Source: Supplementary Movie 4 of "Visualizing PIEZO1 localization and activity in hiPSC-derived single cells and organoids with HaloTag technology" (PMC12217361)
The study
The authors use CRISPR to fuse a HaloTag to both endogenous copies of PIEZO1, a mechanically activated ion channel, in human induced pluripotent stem cells (WTC-11 line). They differentiate these into several cell types and neural organoids, add fluorescent HaloTag ligands, and image where the channel is and when it is active.

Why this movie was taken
It tests whether the tag allows fast, prolonged imaging of PIEZO1 in a moving cell. A live neural stem cell derived from the PIEZO1-HaloTag line, with no drug or other treatment, is labelled with the JF646 HaloTag ligand. The single greyscale channel shows this ligand, which marks PIEZO1-HaloTag whether or not the channel is open; it does not report calcium. TIRF microscopy at 37 °C shows mainly signal close to the glass. One panel, 10 frames per second for 2 min; printed clock in min. Scale bar 10 µm.

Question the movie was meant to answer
How is PIEZO1 distributed in a migrating cell, and does its distribution change as the cell moves?

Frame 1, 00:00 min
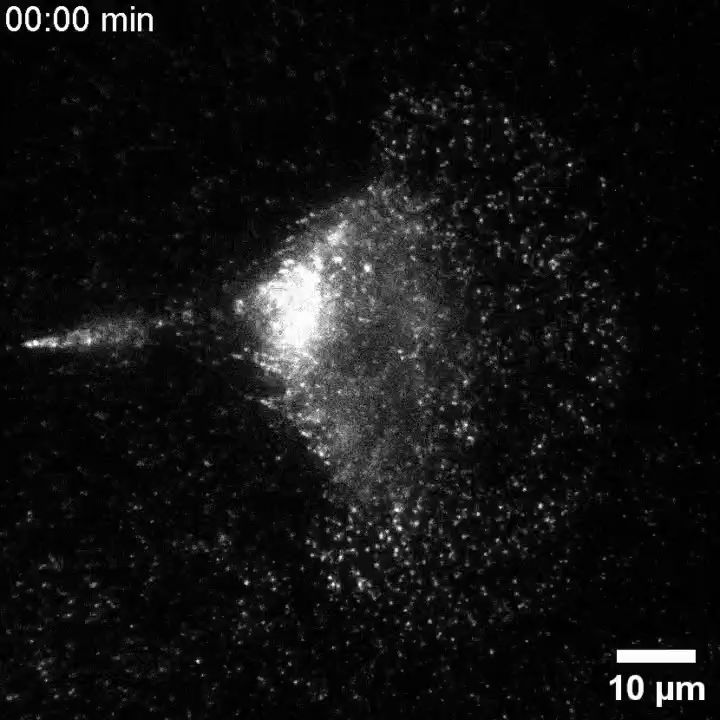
PIEZO1 is a trimeric channel whose curved blades bend the surrounding membrane; rising membrane tension flattens them and opens a calcium-permeable pore. A crawling cell generates such tension itself: actin polymerization extends the front, adhesions grip the substrate, and myosin contraction pulls in the rear. In migrating keratinocytes, PIEZO1 enriches at the rear and promotes retraction. This movie asks whether the channel is also unevenly placed in a human neural stem cell, and whether that pattern shifts as it moves. JF646 reports where the channels are, not whether they are open.

The cell already looks polarized, with a broad fan opposite a narrow rear and a slender trailing process; the travel direction is inferred from this shape until displacement is seen. Across the fan, PIEZO1 forms scattered, separate puncta, probably single channels or small clusters in the basal membrane. Toward the rear, signal merges into an intense patch, and short streaks line one concave flank, perhaps along adhesions or retraction fibres. The patch could be rear-enriched surface channel, but also intracellular pools or thicker, folded membrane near the glass. The process is bright at its tip but dim near the body, perhaps where it lifts off the glass. Puncta beyond the cell may be shed membrane or stuck ligand.

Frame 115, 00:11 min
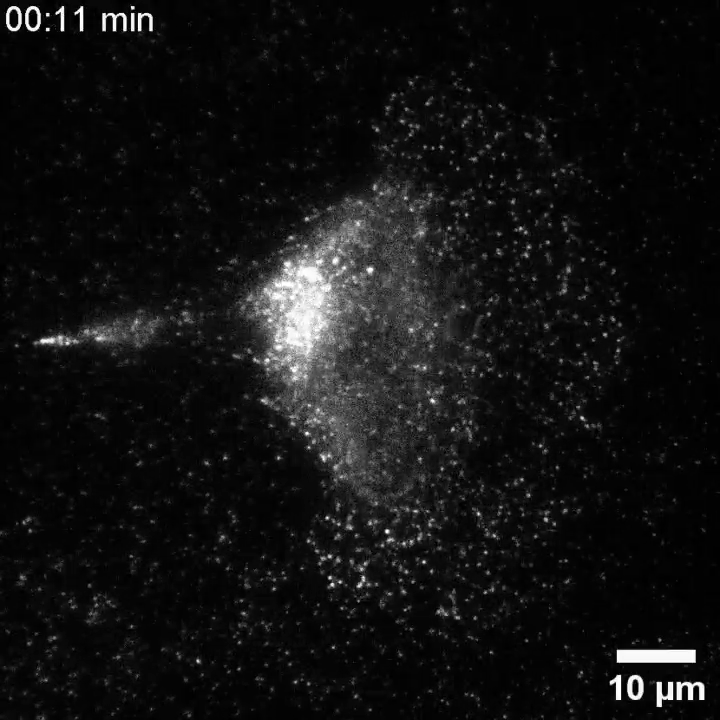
The cell is drawing in its tail: the bright tip of the trailing process has moved about 1.5 µm toward the cell body in 11 s, in small successive steps, while the far margin of the fan has barely advanced. This supports the rear assignment and probably reflects myosin contraction pulling on weakening adhesions. PIEZO1 stays concentrated at the tip as it shortens, so channels travel with the retracting membrane, but whether they open there cannot be told.

The polarized pattern persists. Many round, closely packed puncta now show within the rear patch, one isolated neighbour staying almost in place throughout. The diffuse signal between them has faded by more than a tenth while the puncta keep their brightness, and the patch was partly clipped at the start, so the puncta are probably being unmasked rather than newly formed. They could be vesicles or surface clusters over a diffuse pool. The two main streaks along the concave flank hold their positions, as expected if adhesions anchor them. Across the fan, the puncta rearrange while their density looks similar, consistent with channels diffusing in the membrane.

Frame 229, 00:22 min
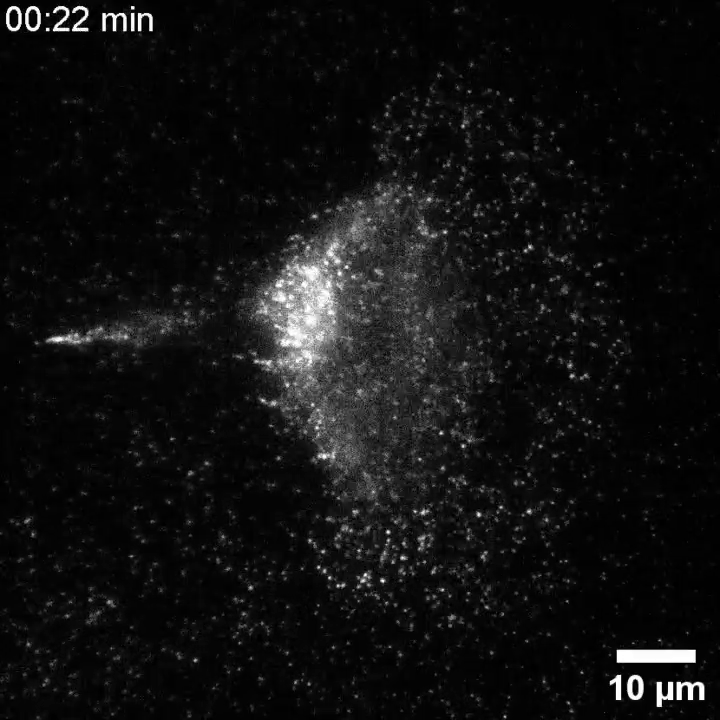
The cell keeps reeling in its tail at a steady pace: the tip has moved about another 1.5 µm toward the body in 11 s, while the fan's outer margin advances little if at all. Rear retraction is therefore still outpacing any frontal advance, as expected if contraction is shortening a cell whose front holds its grip. PIEZO1 signal along the process now reaches farther toward the body, perhaps because membrane gathers as the process shortens or settles closer to the glass.

Along the concave flank, PIEZO1 streaks run roughly parallel to the tail and project from the margin, and their outer ends have kept their places. They are probably membrane held at adhesions or drawn into retraction fibres, though no adhesion marker is present to tell.

The rear patch stays put, with crowded puncta ending abruptly against a dimmer central zone. That border could reflect vesicles packed beside the nucleus, but surface clusters remain possible. The patch has lost about a quarter of its signal since the start while the fan has lost almost none. Bleaching of a brighter, more slowly exchanging pool could explain this as well as dispersal of channels.

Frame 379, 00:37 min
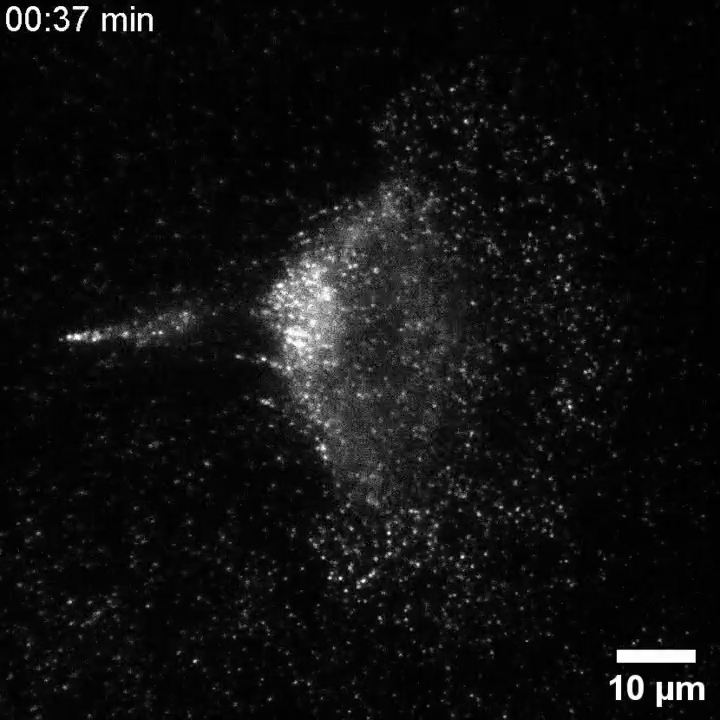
The cell body is now pulling in its rear margin as well as its tail. Along the concave flank the margin has withdrawn by about 1 µm, while the outer ends of two PIEZO1 streaks have held nearly still. One is now a beaded thread joining the margin, and the other sits mostly outside it. This favours retraction fibres, membrane tubes left between a withdrawing edge and persistent adhesions, so some channels are probably held in them rather than carried back. Short PIEZO1 streaks also lie just outside the opposite flank, so both sides of the rear are probably retracting.

The tail tip has come in by another 2 µm or so in 15 s, about the earlier pace, and PIEZO1 along the tail now resolves into separate puncta. The front margin remains nearly stationary, so the cell is still mainly shortening from behind. PIEZO1 stays enriched at the rear, but its patch is dimmer and its inner border softer, which weakens the case for a fixed barrier beside the nucleus; bleaching may contribute to the dimming.

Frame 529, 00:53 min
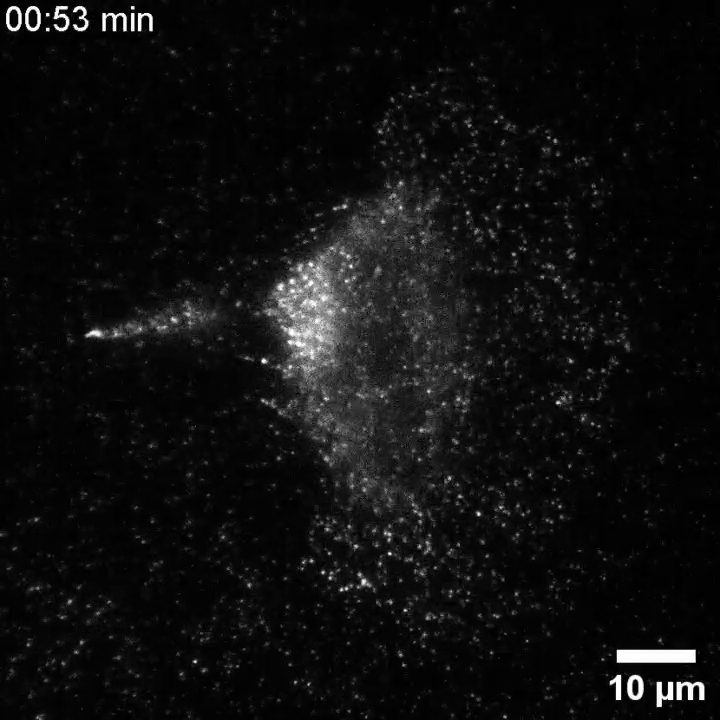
The cell's tail is starting to come in faster, and its front has begun to move. The tail tip has travelled about 2.5 µm toward the body in 15 s, most of it in the second half, when its speed rises to about 0.24 µm/s, perhaps because adhesions near the tip are giving way under contraction. The tail does not slide as one piece: puncta near the tip keep pace with it, while those in the inner half move at less than half that speed, so the process is being compressed along its length. PIEZO1 remains concentrated at the tip. At the middle of the fan, freely moving puncta now reach about 1 µm farther out, the first sign that the leading margin is advancing.

Of the two retraction fibres on the concave flank, the one farther from the tail keeps its outer end fixed and now appears as a thread reaching the margin. The one nearer the tail has crept about 1 µm inward at its outer end, while a bright PIEZO1 bead on its shaft has held its place. The opposite flank has pulled in too, leaving PIEZO1 streaks outside it.

The rear patch now shows well-separated puncta, mainly because the diffuse signal around them has fallen to about half while they stay as bright. This says little about whether they are vesicles or surface clusters.

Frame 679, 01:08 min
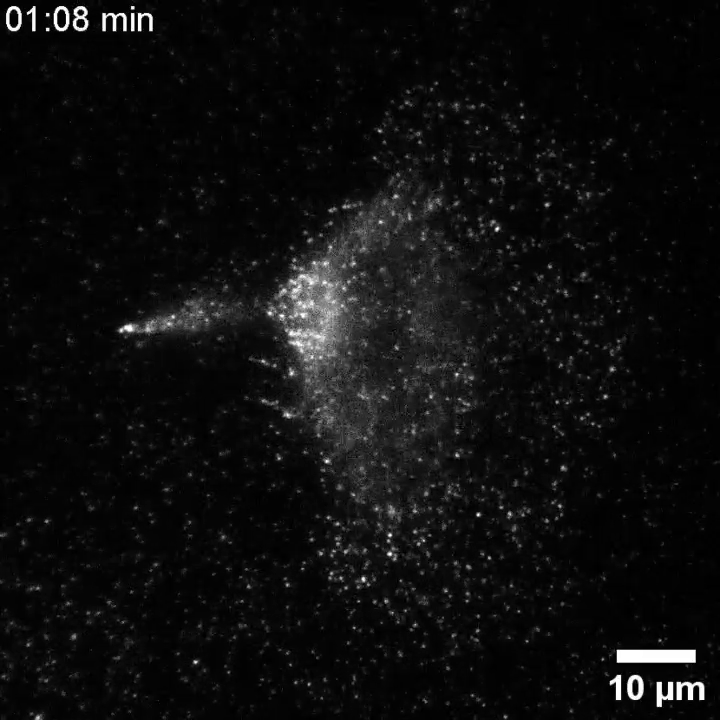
The cell's tail is now collapsing toward the body at its fastest rate so far: its tip has come in about 4 to 4.5 µm in 15 s, at a nearly constant speed with no abrupt jump. That favours gradual peeling of adhesions under sustained contraction over a single sudden release. The outer 6 to 8 µm of the tail moves with the tip, while PIEZO1 puncta nearer the body hardly move, so the process is shortening as its outer part runs in behind a slower inner part. The dim gap at its base is filling in, and PIEZO1 stays concentrated at the tip.

The concave flank has also withdrawn, by up to 2 to 3 µm toward its far corner, leaving clearer PIEZO1-bearing fibres outside it. On the fibre nearer the tail the bright bead has split, part of it sliding toward the body, and the fibre's outer end has drawn in by about another 1 µm, so channels there can be carried back. The other fibre's outer end stays fixed.

The rear patch now shows finer puncta and short parallel streaks near the fibres, which suggests that some channel lies in folded or adhesion-linked surface membrane. The middle of the front has moved out by about another 1 µm, so the cell is extending ahead while its rear retracts several times faster.

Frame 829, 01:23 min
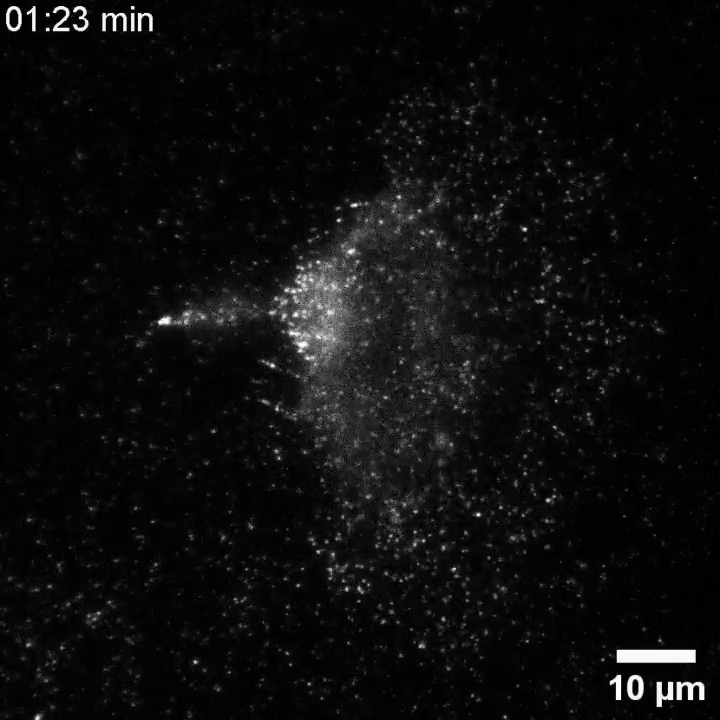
The cell keeps shortening its tail from the tip. The tip has come in by about 5 µm in 15 s, slightly faster than before and without a single abrupt release, while the base beside the rear patch has shifted only about 1 µm. With the gap to the body closing, membrane is probably folding within the process or passing into the body. PIEZO1 remains concentrated at the tip, while the shaft is slightly dimmer.

Both fibres along the concave flank still project outside the cell, but they behave differently. The one farther from the tail keeps its outer end in place, which supports persistent anchorage. The PIEZO1-bearing end of the one nearer the tail has been drawn in by more than 1 µm, up to the spot where its bead had sat, so its outermost attachment has probably yielded. The rear patch keeps bright puncta along its outer rim with hazier signal inward, so rear enrichment survives retraction, though both surface and internal channel remain possible.

The middle of the front has advanced by about 1.5 µm, carrying sparse mobile puncta beyond its former margin; puncta stuck to the glass beyond the cell stay put, so this is real extension. The cell is therefore moving forward slowly while its rear catches up.

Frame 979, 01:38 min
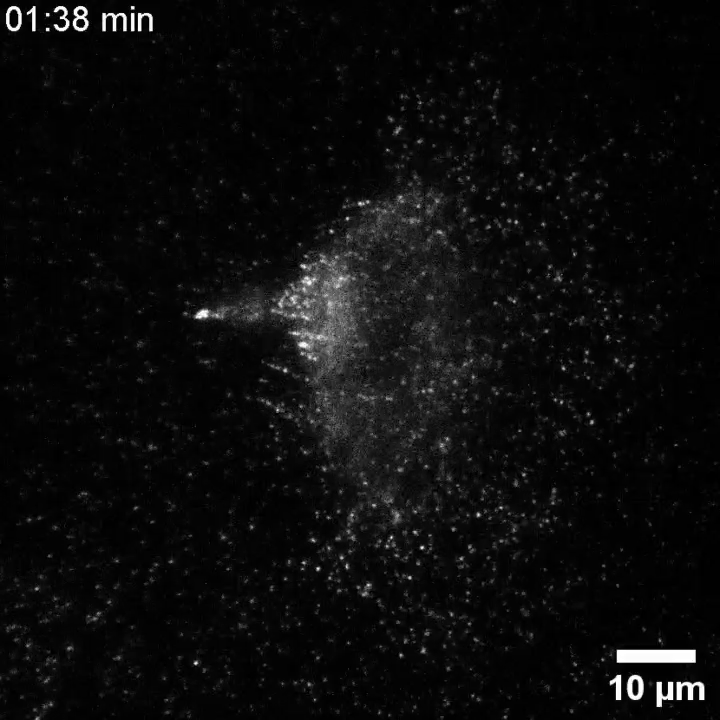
The cell keeps consuming its tail from the tip: the tip has come in by nearly 5 µm in 15 s, slowing a little late in the interval, while the base has hardly moved. The process has therefore lost about a third of its length. Its shaft is hazier and has fewer distinct puncta, rather than brightening as compacted membrane in the TIRF field should. This favours membrane flowing into the body or lifting off the glass over folding in place, though bleaching would also hide some brightening. PIEZO1 remains concentrated at the tip; the faint spots just behind it were already on the glass before the tail passed, so they are not a fibre it is pulling out.

At the rear margin, more PIEZO1 puncta have resolved into short streaks, roughly parallel to the tail and nearby fibres. These are probably surface folds or adhesion-linked membrane under traction, which weakens a purely vesicular patch. The concave flank has withdrawn by perhaps 1–2 µm. The fibre farther from the tail remains anchored, while on the other the bright PIEZO1 streak has slid nearly 2 µm toward the body, leaving one punctum in place. The front has kept the ground it gained and is pushing out a little at its edge, with few puncta in the newest membrane.

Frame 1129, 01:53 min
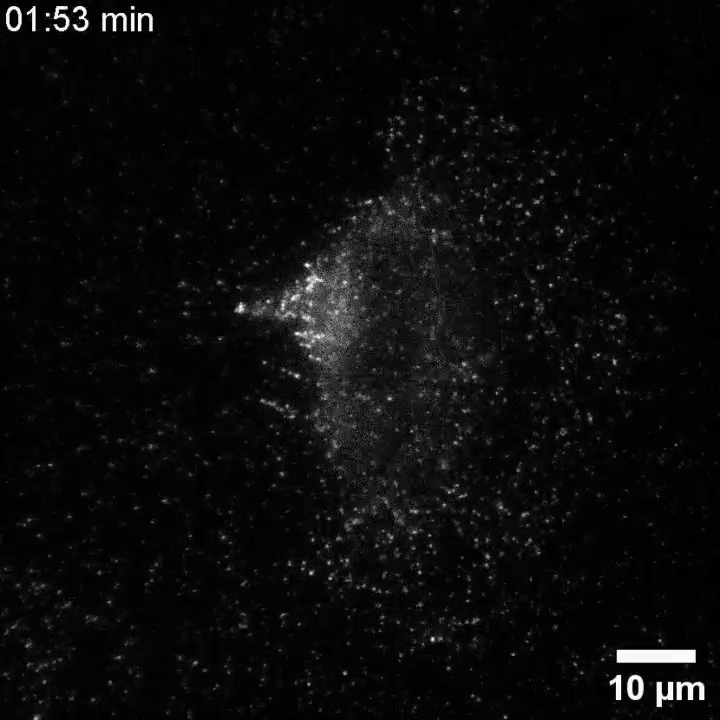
The cell has nearly absorbed its tail. The tip has come in by another 5 µm in 15 s without a jump, recovering from its slight slowing, while the base has barely moved. The process has lost nearly half its remaining length and is now a short cone merging with the rear margin. This fits sustained contraction with gradual adhesion release.

PIEZO1 still marks the tip, but the spot is smaller and dimmer, while puncta at the rear margin remain bright. Bleaching alone therefore explains this poorly; channels may be spreading into neighbouring membrane or lifting off the glass.

Along the rear margin, puncta gather into short rows, keeping PIEZO1 enriched there. The retraction fibre farther from the tail stays anchored. On the one nearer the tail, the PIEZO1 streak has slid about another 2 µm toward the body and separated from a punctum that stays where it was. Channels are probably being drawn back along this fibre while a few remain at an attachment site.

On the tail side of its middle line, the front has pushed out by another micrometre or more, while the rest of its margin holds. The cell is therefore translocating, with a rear that retracts much faster than its front extends.

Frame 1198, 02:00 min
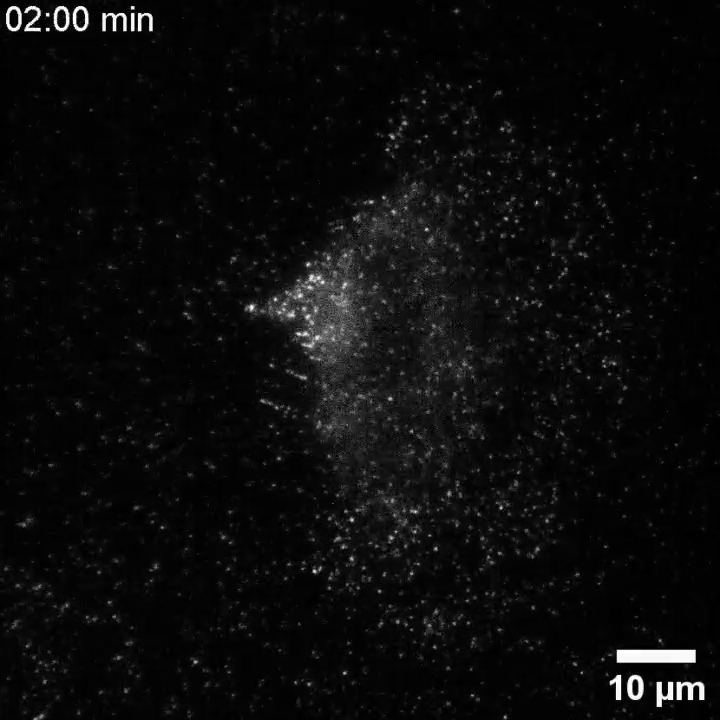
The cell's tail retraction has slowed: the tip comes in by only about 1.2 µm in 7 s, roughly half the previous rate, without a visible jump. With little process left to draw in, the short cone may be meeting the bulk of the cell body, or nearing adhesions that contraction has yet to peel off; neither can be distinguished here.

PIEZO1 still marks the tip, and puncta in the cone and along the rear margin look rounder and more scattered than the rows seen before. Those rows were therefore probably transient arrangements of surface clusters. The retraction fibre farther from the tail keeps its outer end fixed, as it has for the whole two minutes, while the PIEZO1 streak on the other continues to slide toward the body. Short streaks also lie along the opposite flank.

The front shows no clear change in these last seconds, but its middle now stands about 4 µm beyond its starting position, against a tail tip that has come in about 28 µm. Over two minutes, PIEZO1 stayed enriched at the rear as its membrane was drawn in, alongside scattered, mobile puncta across the fan and only sparse ones in the newly extended front. Whether these channels opened or drove retraction remains untested here.

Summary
PIEZO1 opens when membrane tension rises, and a crawling cell makes tension by gripping the substrate and contracting. In this neural stem cell, JF646 shows where the channels are, not whether they open. At 00:00 PIEZO1 forms separate puncta across a broad fan, a dense patch at the rear and a bright tip on a slender tail. Over two minutes the tail tip travels about 28 µm toward the body, while the middle of the front advances about 4 µm, mostly after 00:45. Retraction speeds up from about 0.13 µm/s before 00:22 to about 0.3 µm/s or more after 01:08, then slows in the final seconds. No abrupt jump was seen, which favours gradual adhesion release under contraction, probably by myosin. The tail shortens from its tip: by 00:53 its outer part moves with the tip while its inner part lags, and its membrane then enters the body or lifts off the glass. Both rear flanks also withdraw, clearly by 00:37, leaving PIEZO1-bearing threads, probably retraction fibres.

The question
The movie answers this partly. PIEZO1 is unevenly distributed: 00:00 and 00:22 show scattered puncta in the fan but crowded signal at the rear and tail tip. The pattern is carried along as the cell moves. The tip enrichment travels inward with the retracting tail (00:22 to 01:38), some channel stays in threads outside the flank, and the newly extended front holds only sparse puncta (01:08 to 02:00). The rear stays enriched to 02:00, but more weakly, as diffuse signal fades and leaves discrete puncta. Much of that fading may be bleaching: in another neural stem cell from this study (Supplementary Movie 3), which kept its outline, the brightest zone fell to about a third in the same time. Focus, cell thickness and intracellular pools could also affect the comparison. Because the front moved only about 4 µm, this covers rear retraction well but not a full migration cycle.

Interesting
The tail accelerates while PIEZO1 stays concentrated at its tip. Channel activity there could promote adhesion release, or PIEZO1 could simply ride with compacted membrane. The acceleration is clear; a causal role is speculation. Imaging calcium alongside PIEZO1, comparing PIEZO1 knockout cells and adding a membrane dye would separate these.

Two threads outside the concave flank behave differently. One keeps its outer end fixed for the whole movie; on the other, the end draws in from about 00:45 and its PIEZO1 streak later slides several micrometres toward the body past a punctum that stays behind. Some channels may be held at adhesions while others are reeled in with the membrane. I am fairly confident these are retraction fibres, but not that PIEZO1 is tethered. A paxillin or integrin marker with single-particle tracking would test this.

The rear patch loses about a quarter of its signal by 00:22 while the fan loses almost none, yet discrete puncta within the patch stay nearly as bright throughout. A diffuse pool may bleach without replacement, disperse or leave the TIRF field, unmasking the puncta; the patch was also partly clipped at the start. Unsaturated TIRF paired with widefield imaging, a membrane-impermeant HaloTag ligand and a bleaching control would distinguish these.

